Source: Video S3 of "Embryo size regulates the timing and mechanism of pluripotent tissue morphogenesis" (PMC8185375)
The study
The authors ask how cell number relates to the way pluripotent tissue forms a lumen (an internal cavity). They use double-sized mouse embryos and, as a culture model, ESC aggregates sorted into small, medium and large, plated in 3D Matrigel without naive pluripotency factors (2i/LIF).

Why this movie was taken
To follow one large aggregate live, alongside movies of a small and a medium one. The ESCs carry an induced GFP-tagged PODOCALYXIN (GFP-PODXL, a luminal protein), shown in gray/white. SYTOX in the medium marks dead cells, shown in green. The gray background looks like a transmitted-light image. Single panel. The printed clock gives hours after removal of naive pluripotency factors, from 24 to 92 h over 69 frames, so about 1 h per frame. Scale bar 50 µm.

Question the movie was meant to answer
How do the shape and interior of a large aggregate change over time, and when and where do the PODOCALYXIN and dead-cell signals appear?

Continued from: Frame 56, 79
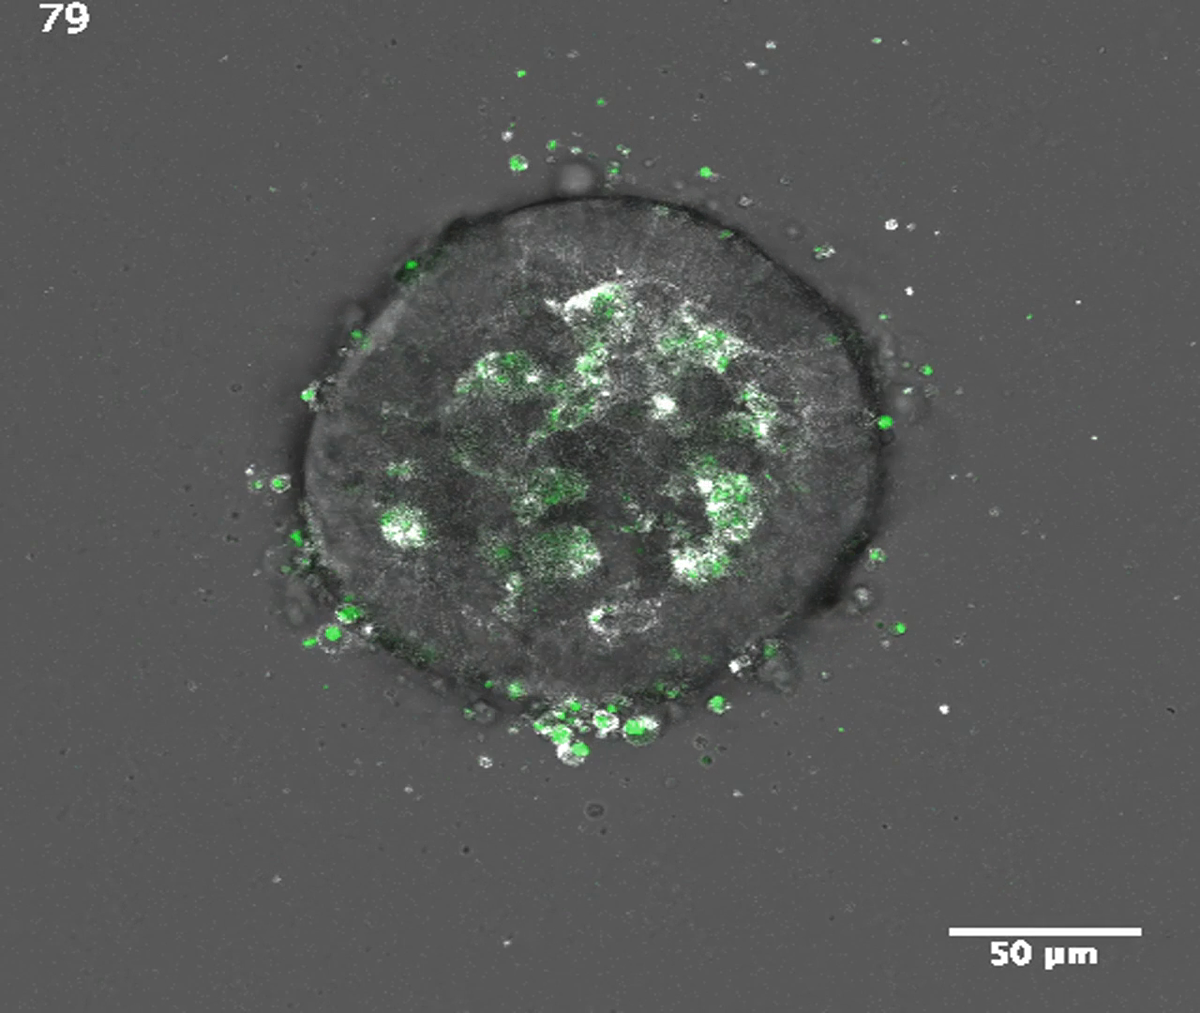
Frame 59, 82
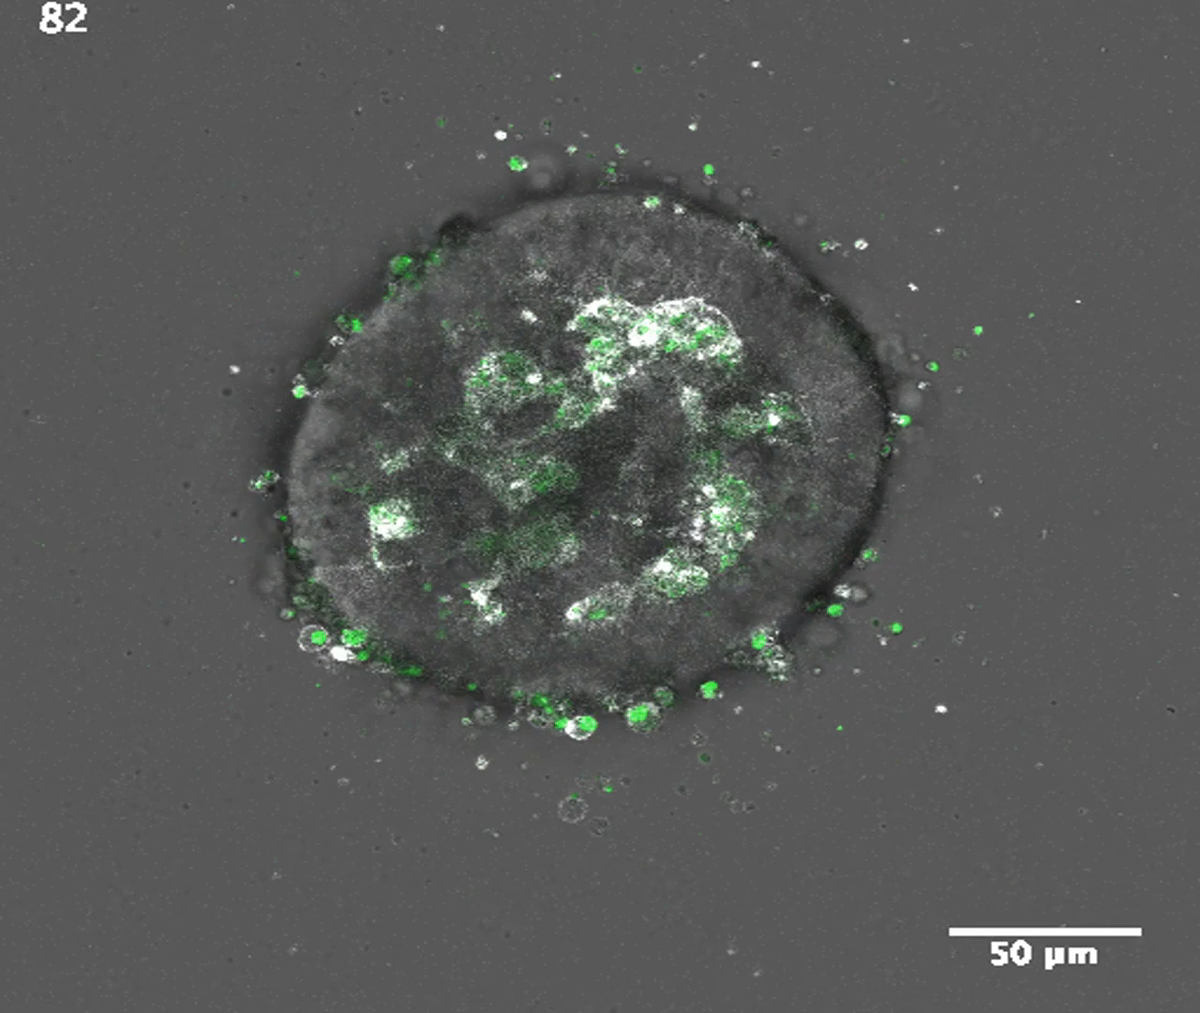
Rim cells probably join two neighbouring apical sites into one larger compartment beneath the upper surface. The two PODXL clusters there are separate at 79 h, share a smooth rim-side line at 80 to 81 h, and by 82 h form a two-lobed structure about 45 by 23 µm. Because the connection persists for three frames, it is stronger evidence for linking than the earlier arcs. SYTOX-positive material still packs the interior, so apical membrane appears to be joining around dead material rather than around an emptied space.

The lower oval loses its clear interior: its outline becomes partial, and by 82 h it holds mixed PODXL and SYTOX, weakening my small-lumen reading. At 81 h PODXL briefly outlines a cell-sized polygon near the rim, showing that a ring can also be a single cell's border.

The SYTOX-poor rim is about 25 to 30 µm deep over the upper site, so its cells may be lengthening, although focus could contribute. Width reaches about 156 µm without an open shared cavity.

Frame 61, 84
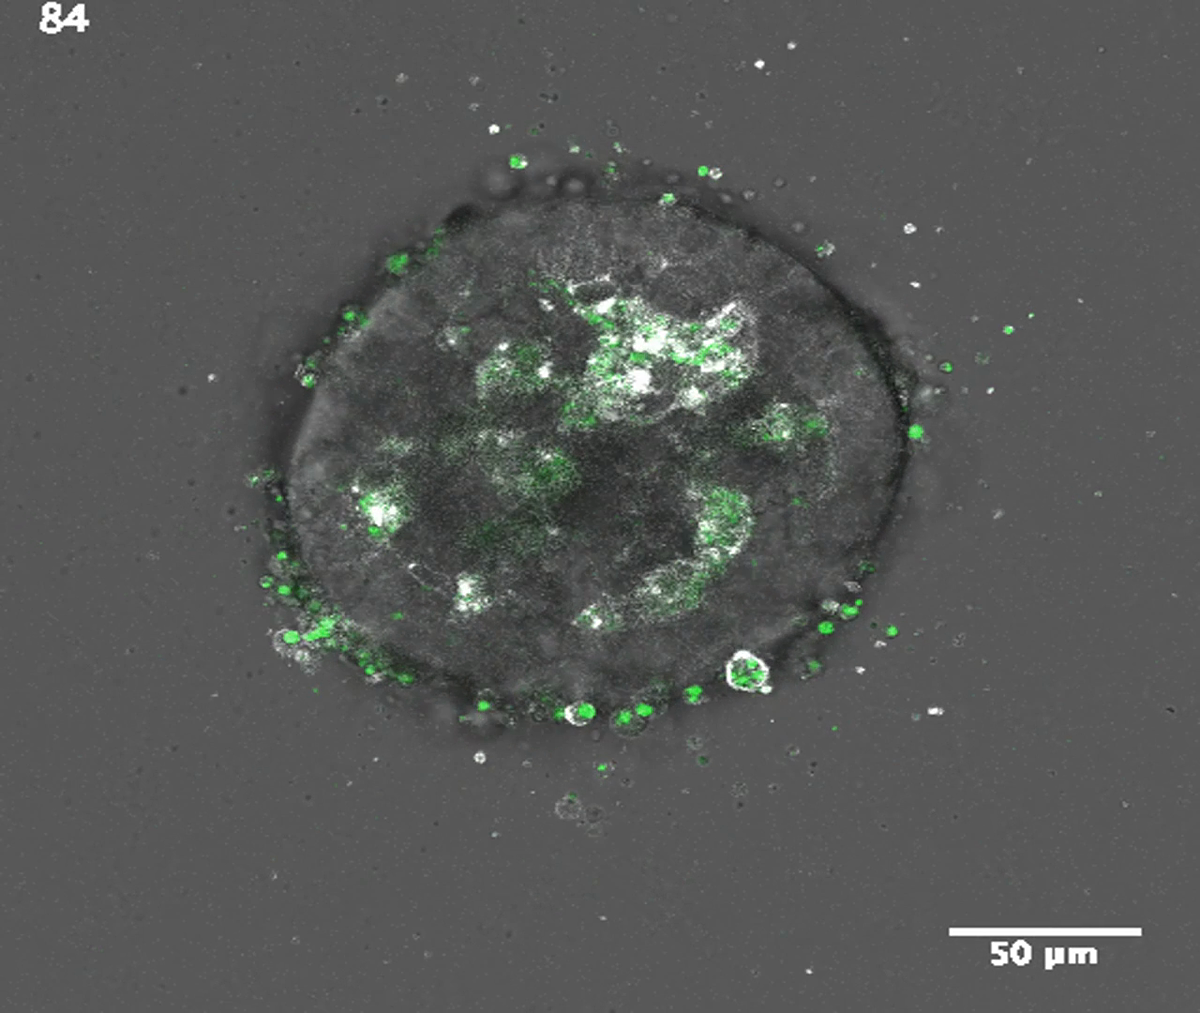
Rim and inner cells appear to enlarge the upper PODXL compartment toward the core. It deepens from about 23 to 34 µm over two hours while staying 45 to 50 µm wide, and a faint curved PODXL line borders its core side by 84 h. SYTOX-positive material still packs it, so added apical membrane, accumulating dead cells or a focal shift could all contribute.

In the central core the opposite happens: one of two mixed clumps, clear until 79 h, has now lost nearly all its PODXL and most of its SYTOX, while clumps nearer the rim stay strong. Deep debris may be breaking down, or this site may have left the plane.

At 83 h, PODXL loops around a SYTOX-free, cell-sized oval on the rim side, then by 84 h only short branches and a notch remain. A living cell is probably pressing into this site, perhaps rounded for division, as happens apically in pseudostratified epithelia. The smooth rim-side border I described at 82 h is therefore not stable.

The side-flank and lower clumps now form a nearly continuous PODXL/SYTOX crescent about 50 µm long, suggesting a second linked site. Width reaches about 161 µm, but no emptied cavity is visible.

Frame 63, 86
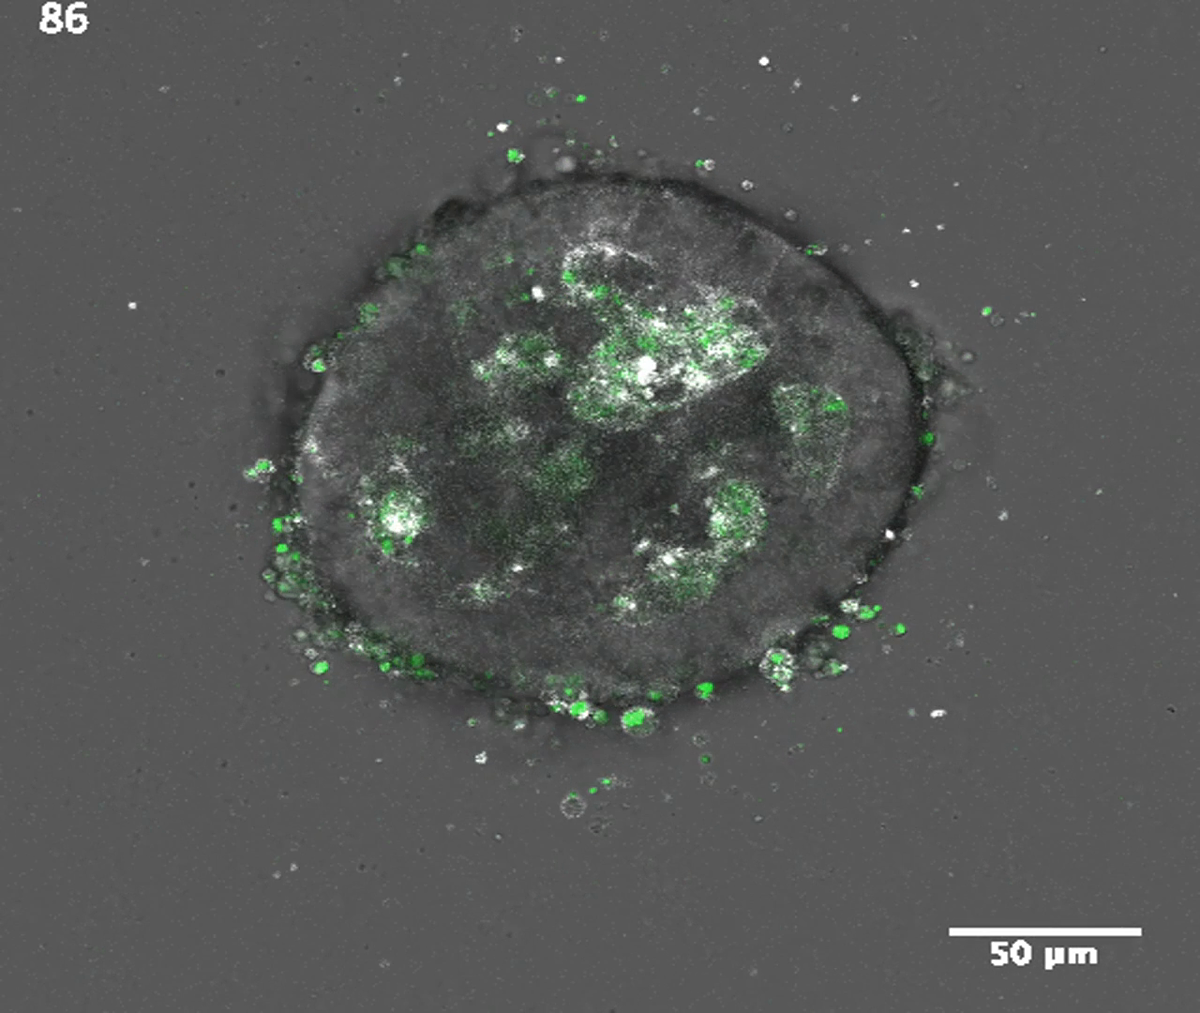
Rim cells are probably shaping two bounded apical compartments, while dead material still fills them and the core sites fade. The main upper site keeps a dense body about 37 µm deep, and its core-facing PODXL edge becomes smoother by 86 h, supporting a real enclosure. Within that edge, a SYTOX-free gap under 10 µm persists through all three frames, perhaps a living cell or a small cleared space.

On its rim side, PODXL outlines a rounded, cell-sized profile at 85 h, then by 86 h a loop of about 23 by 14 µm, largely SYTOX-free. This may be a cell rounded near the apical surface or a new cleft; no division is visible.

Along the side flank, a diffuse clump takes on an oval PODXL outline, about 27 by 19 µm, around stippled SYTOX. The nearby crescent I called nearly continuous now looks like two adjoining clumps, so that link is weaker.

The second central clump has also lost its PODXL by 86 h, leaving only diffuse SYTOX, so PODXL-rich sites are now mainly under the rim or reach inward from it, as far as this plane shows. Width reaches about 164 µm without a shared open cavity.

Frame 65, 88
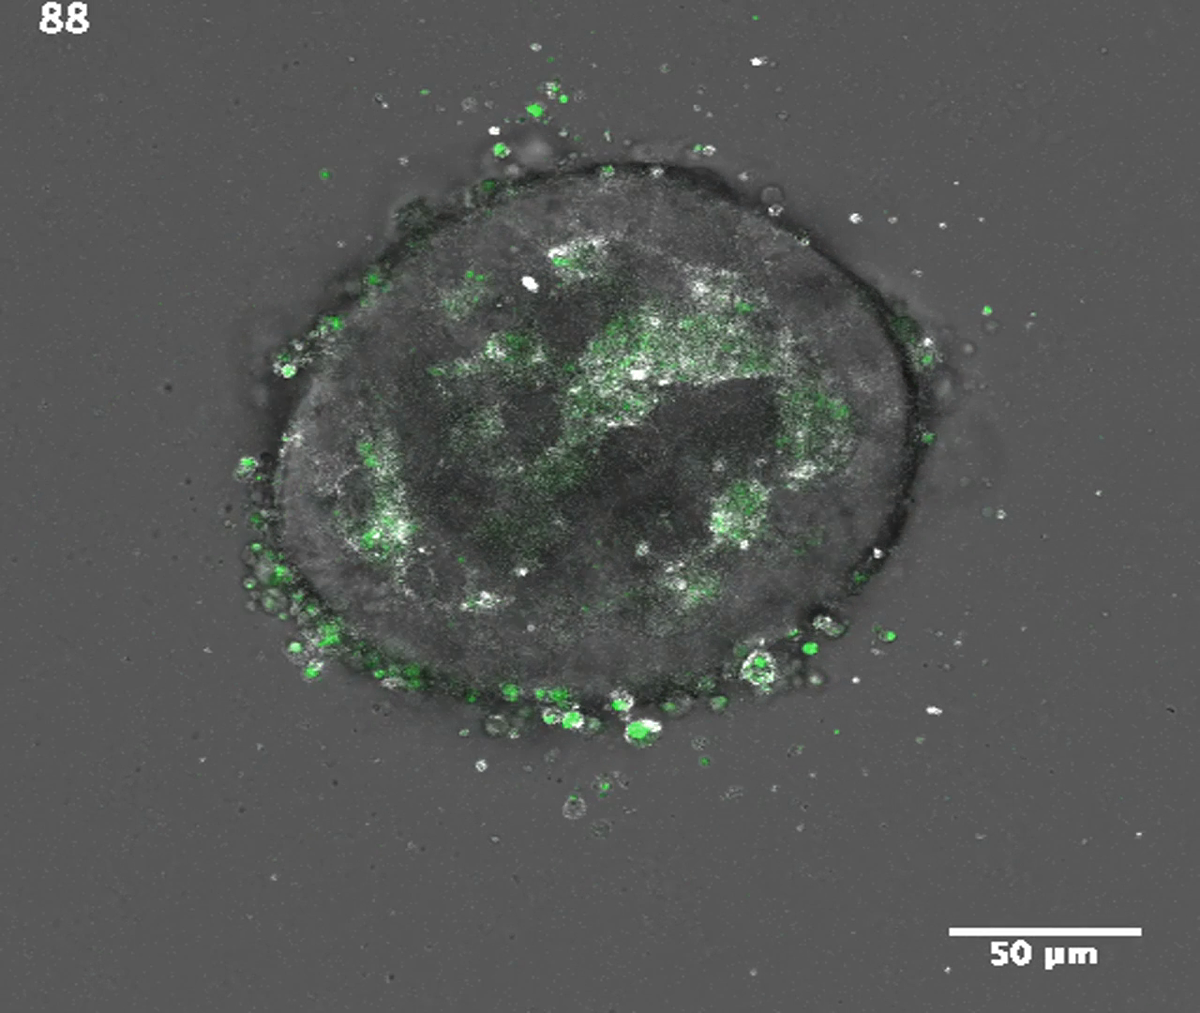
Rim cells are probably linking the main upper compartment to the side-flank site, turning separate apical pockets into a longer, debris-filled band beneath the rim. The compartment tapers toward that flank at 87 h, and by 88 h grainy PODXL and SYTOX bridge the gap. Its core-facing edge sharpens over both hours against a SYTOX-free area about 30 µm across. That area is probably living inner cells facing the compartment, though a cleared space is possible. The contents change from bright clumps to finer, more even grain: bright PODXL area inside falls by about a quarter and bright SYTOX area by about a third, while debris outside does not dim. Dead cells may be breaking up, although softer focus or light lost in thicker tissue could contribute.

On the opposite flank, a compact clump becomes two, then a strip about 30 µm long, curving around a SYTOX-poor, cell-sized profile on its rim side. New apical contacts may be extending there.

The upper rim-side loop opens at 87 h and shrinks to a patch, weakening my new-cleft reading. The two lower-flank clumps also separate. Width reaches about 168 µm, with no clearly open shared cavity.

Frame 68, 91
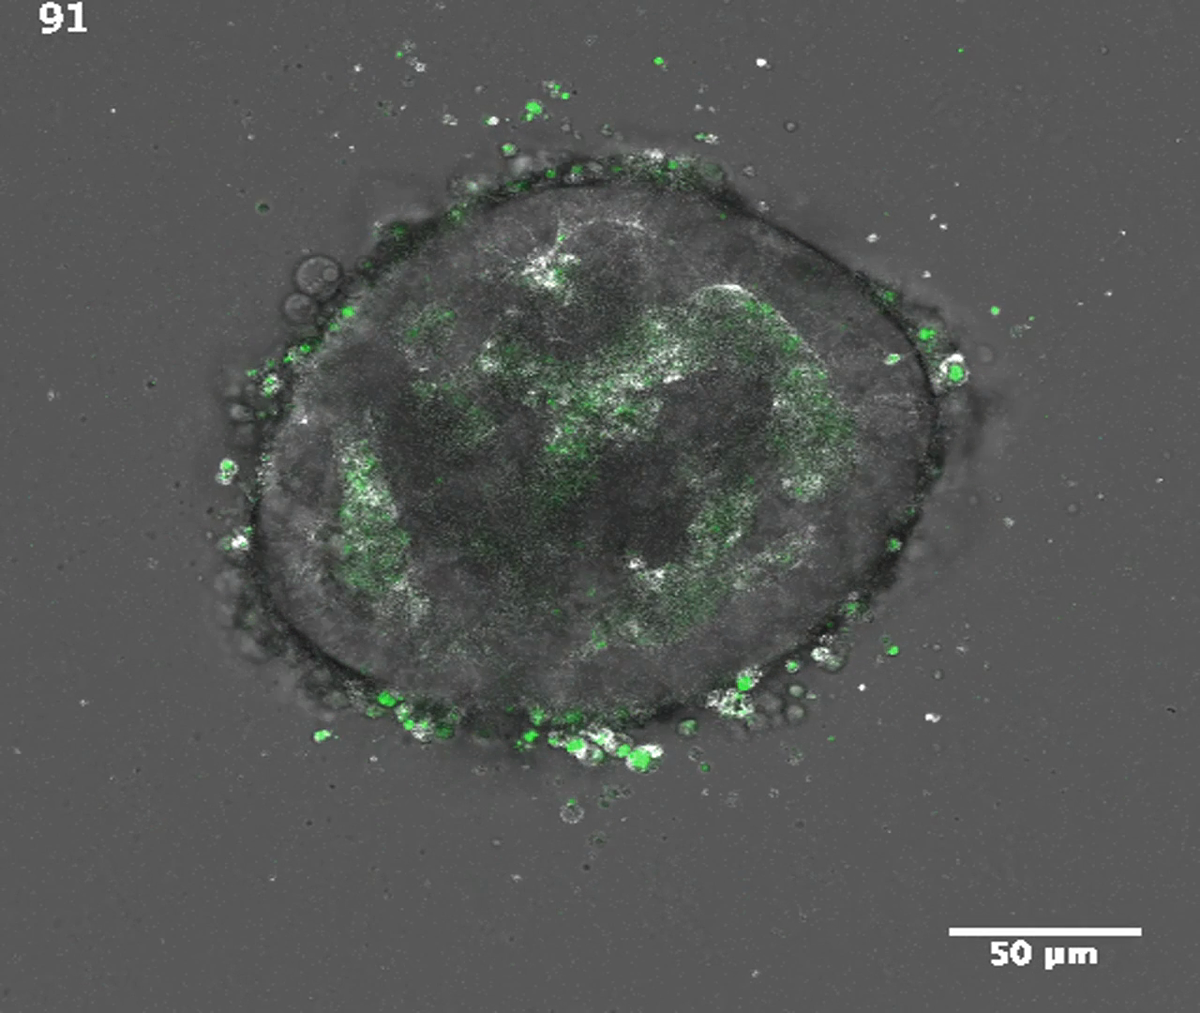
Rim cells are consolidating separate apical sites into longer, debris-filled compartments around a core that still does not open. The bridge from the main upper compartment to the side-flank site persists from 88 to 91 h, so this link is now well supported. By 91 h a smooth PODXL arc of about 40 µm edges it on the rim side, as expected if neighbouring cells share one apical surface. The two lower-flank clumps I called separate join by 89 h and stay joined as a band about 55 µm long. On the opposite flank, the strip grows into a wedge of about 45 by 16 µm with a fairly sharp core-facing edge.

Inside these sites the bright PODXL and SYTOX grains fade by over a third in three hours, while mean SYTOX hardly changes and debris outside stays bright. Dead material is therefore becoming more diffuse, probably as cells fragment or release DNA, rather than being removed; deeper tissue and focus may add to the fading. The medium aggregate's single PODXL-lined cavity also turns from coarse to fine SYTOX grain late in its movie.

The SYTOX-free area beneath the upper band persists, but its PODXL edge becomes patchier, so living inner cells remain likelier than a cleared space. Near the upper rim, PODXL branches toward the surface, perhaps along lateral borders. Width reaches about 176 µm, so growth continues.

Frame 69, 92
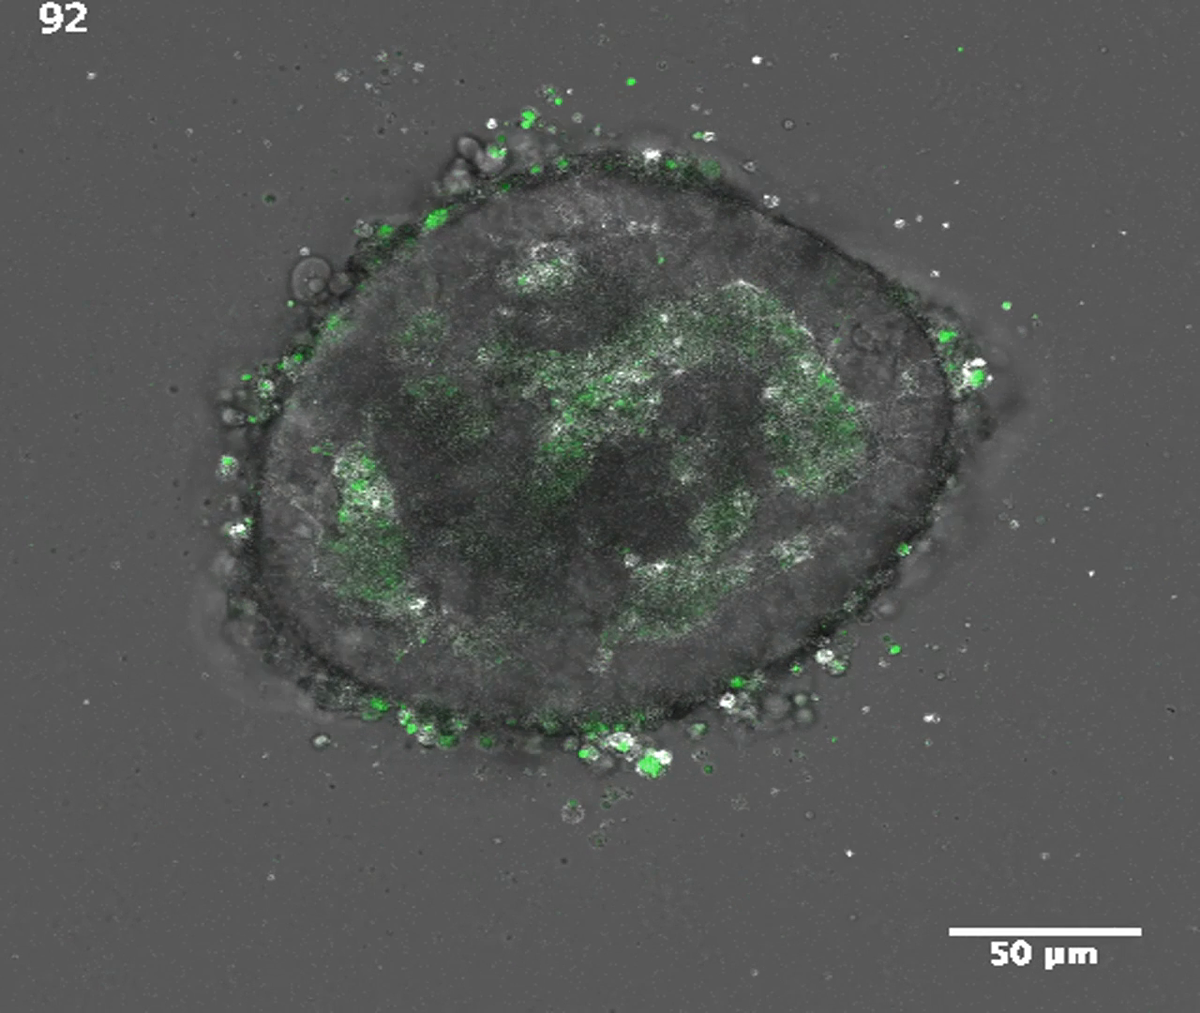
The aggregate ends the movie with several debris-filled apical compartments around a dark, largely SYTOX-free core, rather than one open lumen. The linked band beneath the upper and side rim persists, and its side-flank part is still packed with SYTOX-positive material and edged on the rim side by a PODXL line, now fainter and more broken. Fine lines still cross the SYTOX-poor rim there toward the surface, which supports tall, columnar cells.

Near the upper rim, the branching PODXL is replaced by a compact oval about 20 µm long with some SYTOX inside, so my lateral-border reading there is weakened. In the lower-flank band, one end now looks like a separate oval around SYTOX, so that join may be partial. A small PODXL patch appears within the SYTOX-free area below the upper band, which fits contacts between living inner cells better than a cleared space, though a focal shift could reveal it.

Width reaches about 181 µm, roughly double the start, so growth and polarisation have continued alongside death. Bright PODXL area inside is now about half its 88 h level. SYTOX remains spread through the compartments but without its earlier bright clumps, so debris has become diffuse and has not visibly left.

